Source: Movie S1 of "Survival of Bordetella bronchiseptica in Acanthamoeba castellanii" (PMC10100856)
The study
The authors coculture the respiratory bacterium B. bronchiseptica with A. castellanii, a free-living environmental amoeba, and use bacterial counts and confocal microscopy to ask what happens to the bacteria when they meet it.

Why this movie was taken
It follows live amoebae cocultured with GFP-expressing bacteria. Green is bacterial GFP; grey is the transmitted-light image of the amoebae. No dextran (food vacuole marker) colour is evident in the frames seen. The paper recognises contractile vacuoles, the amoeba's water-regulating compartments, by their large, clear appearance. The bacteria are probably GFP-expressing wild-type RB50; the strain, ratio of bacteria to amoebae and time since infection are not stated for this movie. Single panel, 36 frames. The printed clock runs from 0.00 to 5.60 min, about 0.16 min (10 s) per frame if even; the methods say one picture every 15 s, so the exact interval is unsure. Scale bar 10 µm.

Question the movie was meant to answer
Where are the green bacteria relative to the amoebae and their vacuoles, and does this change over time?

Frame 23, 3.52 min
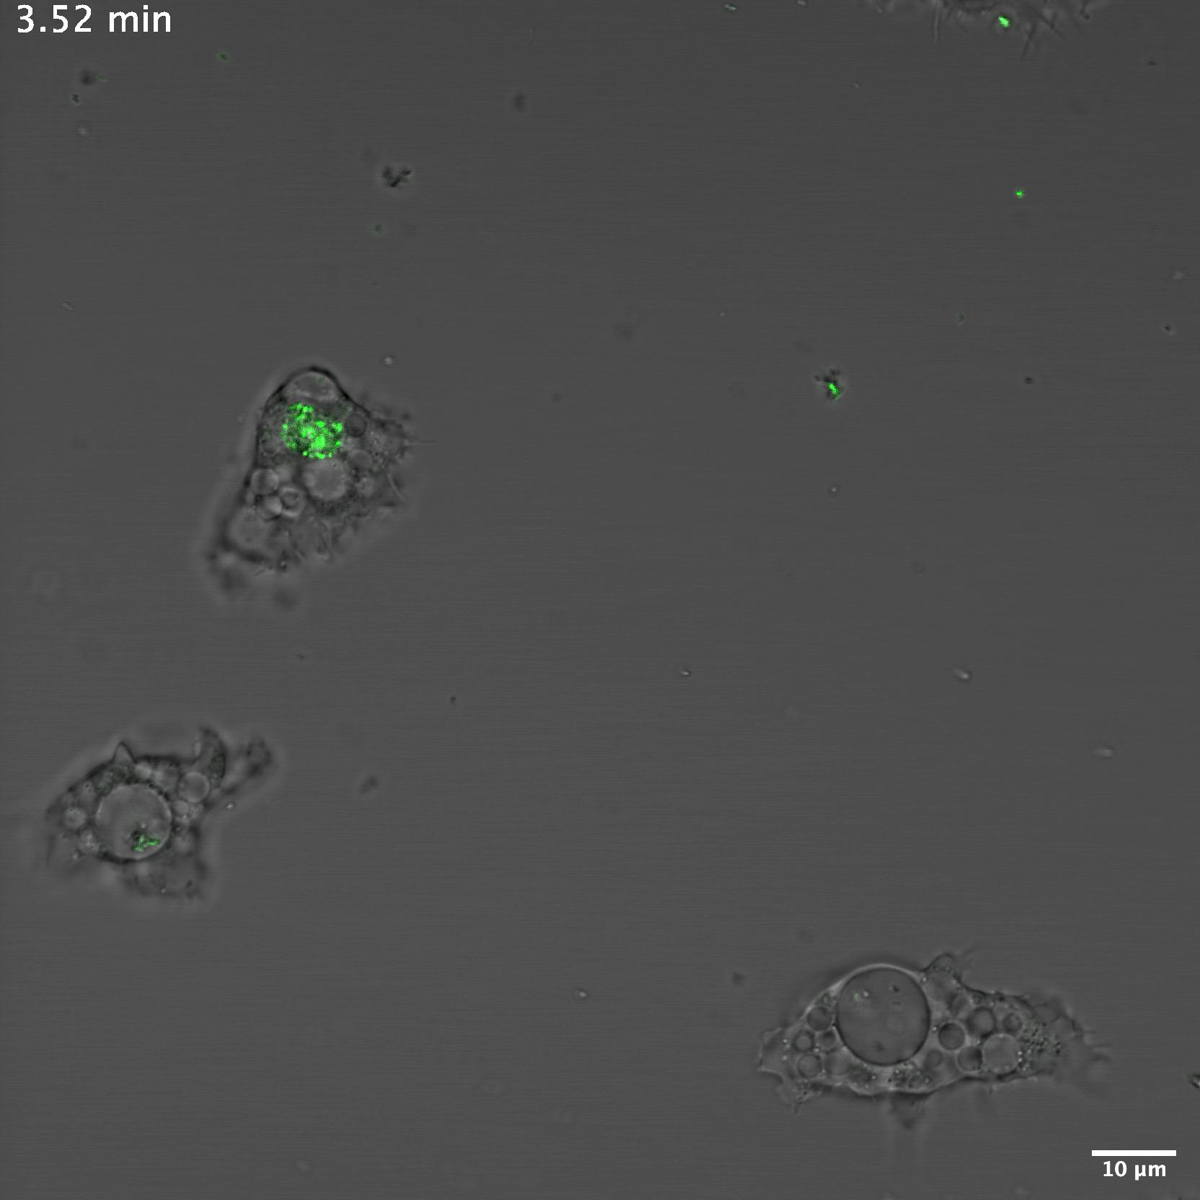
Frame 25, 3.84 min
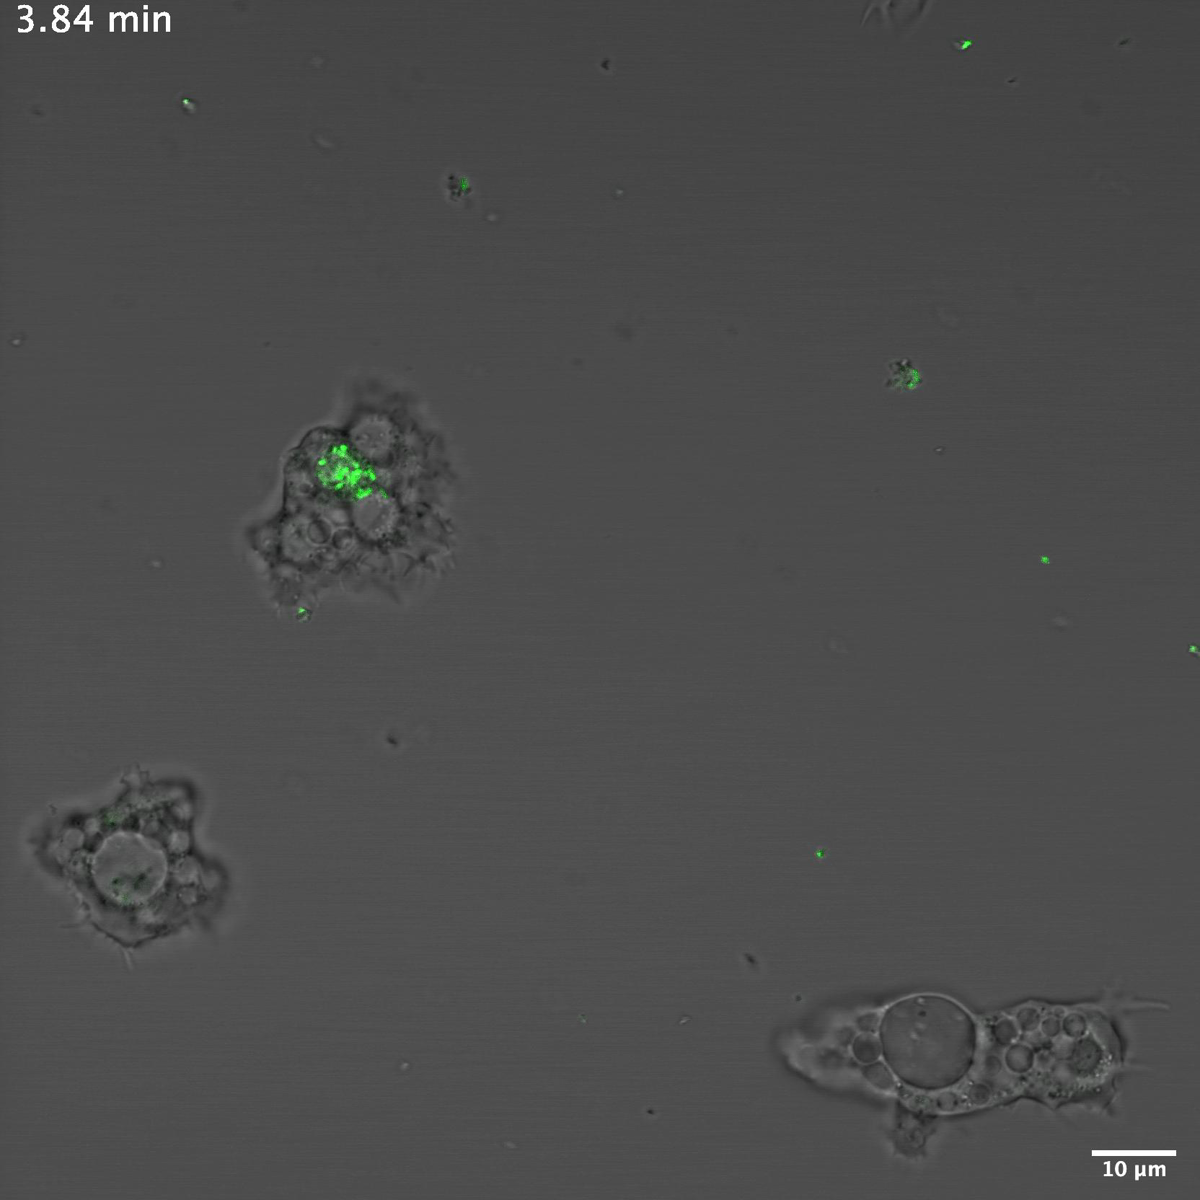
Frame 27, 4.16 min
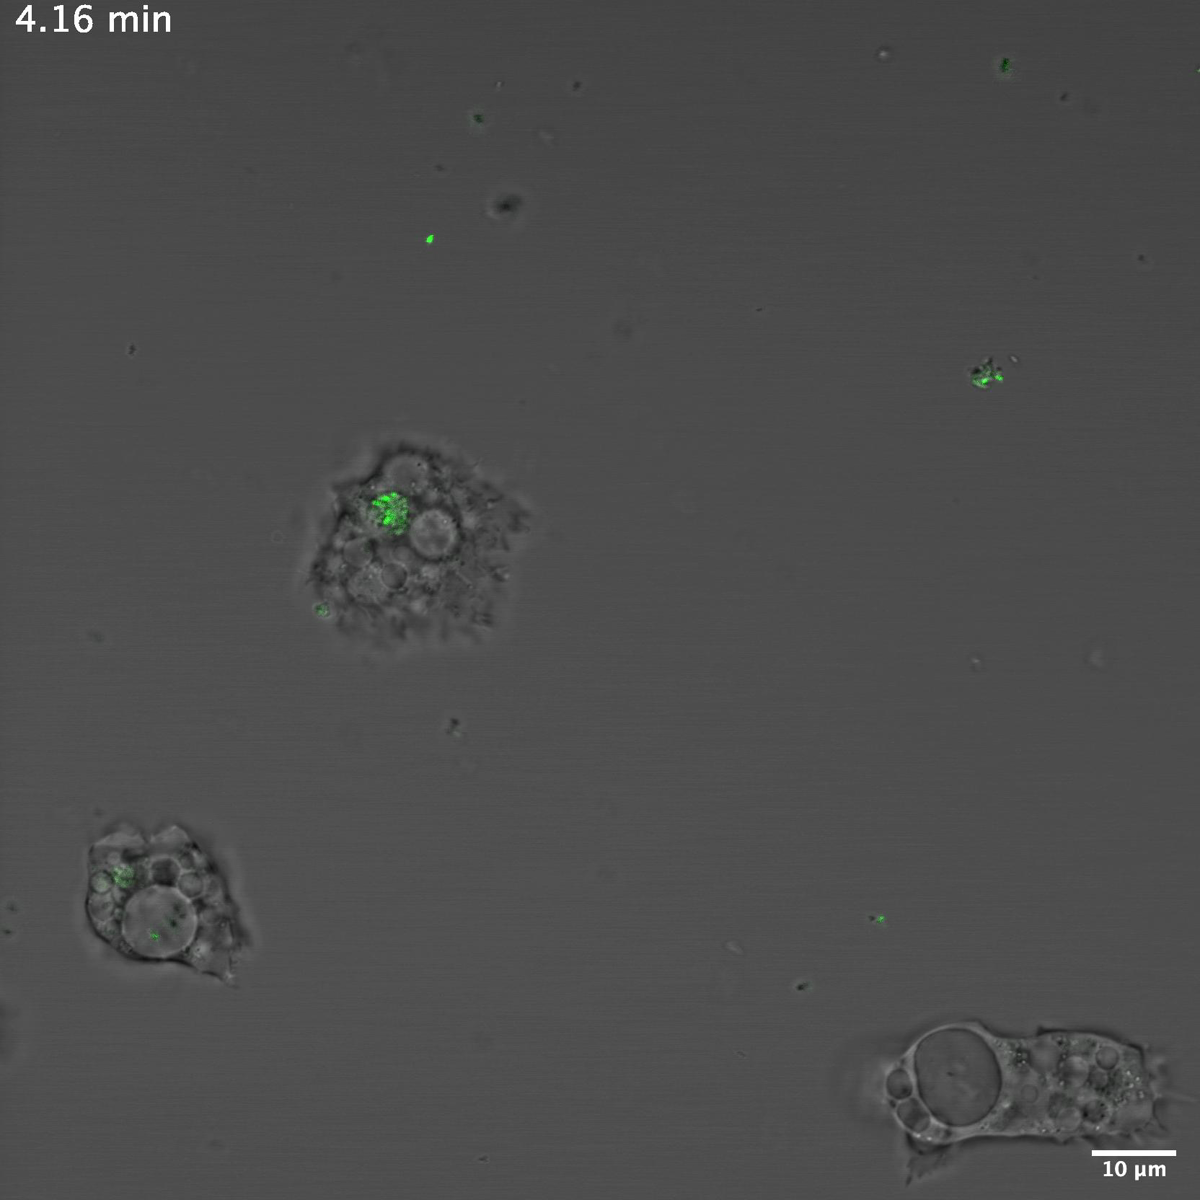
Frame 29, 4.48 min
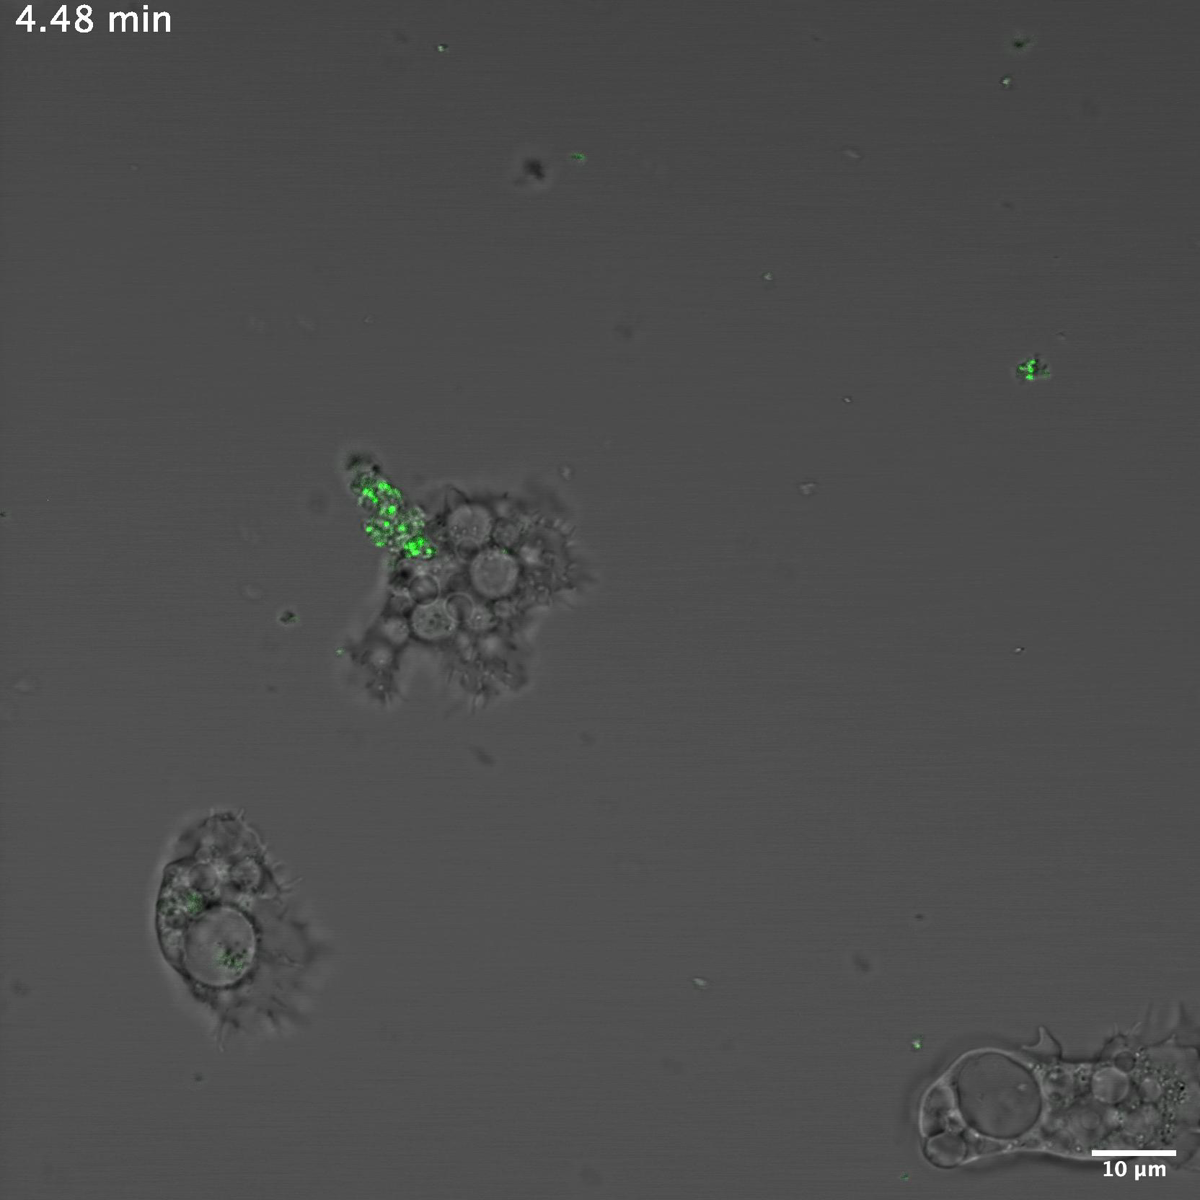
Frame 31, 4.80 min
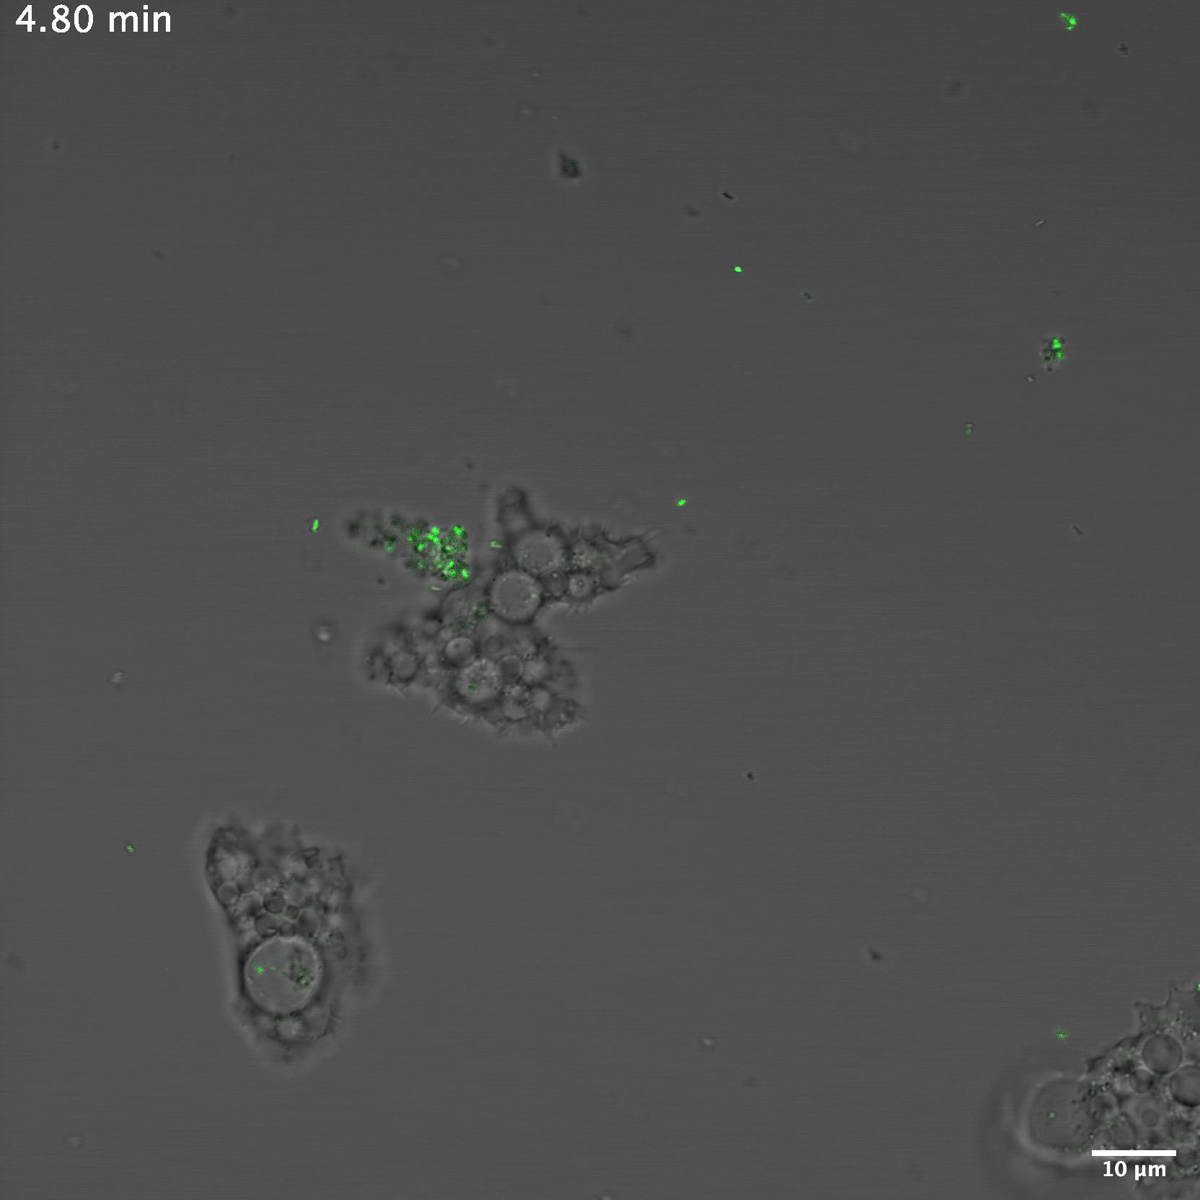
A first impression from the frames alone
An amoeba expels a packed bacterial cluster as one cohesive column and stays intact and motile. Seen: the GFP-positive cluster is inside at 4.16 min. A finger crosses the margin at 4.32 min, and by 4.48 min a column about 15 by 5 µm lies mostly outside. The neighbouring clear vacuoles stay full and the cell crawls on. Inference: one compartment opened at the plasma membrane without lysis. The column may be a cast of a narrow opening. Established: other bacteria leave Acanthamoeba by exocytosis, and amoebae egest food-vacuole residue, so active bacterial escape and ordinary egestion both fit. The compartment is not identified.

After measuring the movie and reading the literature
Amoeba squeezes out a clump of swallowed bacteria
In the one densely packed amoeba of this movie, a clump of swallowed bacteria comes out as a sticky column while the cell stays intact and crawls on, which is the event the source paper itself shows.

The mechanism cannot be tested here: there is no membrane dye, z-stack, compartment marker or killed-bacteria control, and the paper has no other movie. What follows is one event in the one densely packed cell.

The event is real. The green mass lies inside the outline until 4.16 min. A blurred finger crosses the margin at 4.32 min, and a granular column stands outside by 4.48-4.64 min, 15.0 x 5.1 µm in GFP at frame 30. A neighbouring clear vacuole stays 5.0-5.5 µm, and the cell moves away from the exit while debris drifts separately. The column has a broken bacterial edge and is in two pieces at frame 36. Non-lytic egestion of one cohesive mass is the best reading, about 80%.

Two measurements limit it. Cluster GFP halves at frames 27-28 and recovers, so focus changed during exit. At frames 17-20 an exposed-looking lobe appears at another edge and is gone by frame 21. The mass may thus have been exposed before 4.16 min, and the opening time claimed by the first reader is not established.

The event is also what the movie was published to show. Fig. 2C crops this cell, including 4.00, 4.48 and 5.44 min, and attributes exit to contractile-vacuole water expulsion; the text says the bacteria leave 'along with the CV content'. Figs 3, 5, S1 and S3 show where bacteria sit, not expulsion. Fig. 3F shows giant packed food vacuoles, rare with wild type, which keeps food-vacuole egestion open.

One possible addition is timing. By eye, the roughly 12 µm clear vacuole around the bacteria at frames 1-4 is not visible at frame 5, 3.7 min before exit. A featureless-area test run to check this was inconclusive: it fell from 2661 to 0 px over frames 1-5 but rose again to about 850-1160 px at frames 16, 17, 20 and 26 and failed in part on its controls. I also withdraw the lower-right cell as a comparison: its GFP is zero at frames 11-15 and nearly zero at frame 10 while the vacuole is still visible, which fits a focus change. The uncoupling of water loss and bacterial exit is therefore a question (about 20%), not a result.

Non-lytic bacterial exit from this amoeba is already reported for V. cholerae and S. maltophilia. The finding is sound, but it is in the source paper. A membrane dye with dextran preload, over many cells, would decide the route.

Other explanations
Overall event:
1. Mass already exposed in an open pocket or surface fold before 4.16 min: about 15%. For: lobe at f17-20 (4 frames). Against: cluster within the vacuole outline at f1-4 and within cytoplasm at f13-16 and f21-27; single plane.
2. Filled host protrusion: about 4%. Against: granular broken edge, separation at f36; no membrane dye.
3. Drift, splice or display artefact: about 1%.
Route, if egestion is right (sums to 100%):
a. Food-vacuole or post-lysosomal egestion, 45%. For: packed granular compartment; constitutive exocytosis reported for A. castellanii. The source itself shows giant food vacuoles packed with bacterial debris, mostly in the Bvg+ mutant and in under about 2% of amoebae with wild type (Fig. 3D, F). Against: the paper's dextran data place most wild-type bacteria outside dextran vacuoles (Fig. 2A, S1); cluster begins in a large clear vacuole.
b. Contractile vacuole, as the authors say, 45%. For: large clear vacuole at f1-4, and clear vacuoles with bacteria in Figs 2B, S3, 5. Against: by eye no large clear vacuole around the mass at f5-27; the area measure is not decisive.
c. Active bacterial escape, 10%: no evidence for or against here.

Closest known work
Nearest: PMC10100856 (source; passages and Figs 2, 3, 5, S1, S3 opened): same event, assigned to CV water expulsion. What is left as new is only a timing question from one cell.
PMC6110790 (passages opened): V. cholerae leaves A. castellanii trophozoites by exocytosis; from the CV it escapes after encystment and lysis.
PMC10913462 (passages opened): S. maltophilia leaves A. castellanii by non-lytic exocytosis, inferred from intact trophozoites and extracellular bacteria; calls for time-lapse.
PMC5900056 (passages opened): live Cryptococcus leaves Dictyostelium by constitutive exocytosis or vomocytosis; cites constitutive exocytosis in A. castellanii.
PMC7262877 (passages opened): Dictyostelium CV and post-lysosome exocytosis, no bacterial cargo tracked.
PMC7601845 (search listing only): ciliates package bacteria in fecal pellets.
PMC2937486 (not available): Cryptococcus non-lytic exocytosis from A. castellanii, by title only.

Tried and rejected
GFP conservation: not usable, focus changes in-plane GFP.
Featureless-area test of fluid loss: inconclusive. It finds large vacuoles in the controls (1259-4934 px in most control frames) but gives 1434 px at f12 in the lower-right cell, where the vacuole is broken up, and misses the infected cell's visible outline at f3-4.
Lower-right cell as a control for CV discharge with bacteria retained: withdrawn. GFP there (>15 threshold) is 278 (f8), 182 (f9), 8 (f10), 0 (f11-15), 136 (f16), 206 (f17); it is nearly gone at f10 while the vacuole is still visible, which fits a focus change, and retention through collapse is not seen. Its circle fits at f1, f9, f10 caught wrong edges.
Cell-mask test of the f17-20 lobe: uninformative, mask too wide.
Whole-field drift: rejected.
Literature searches: no closer case than the source.

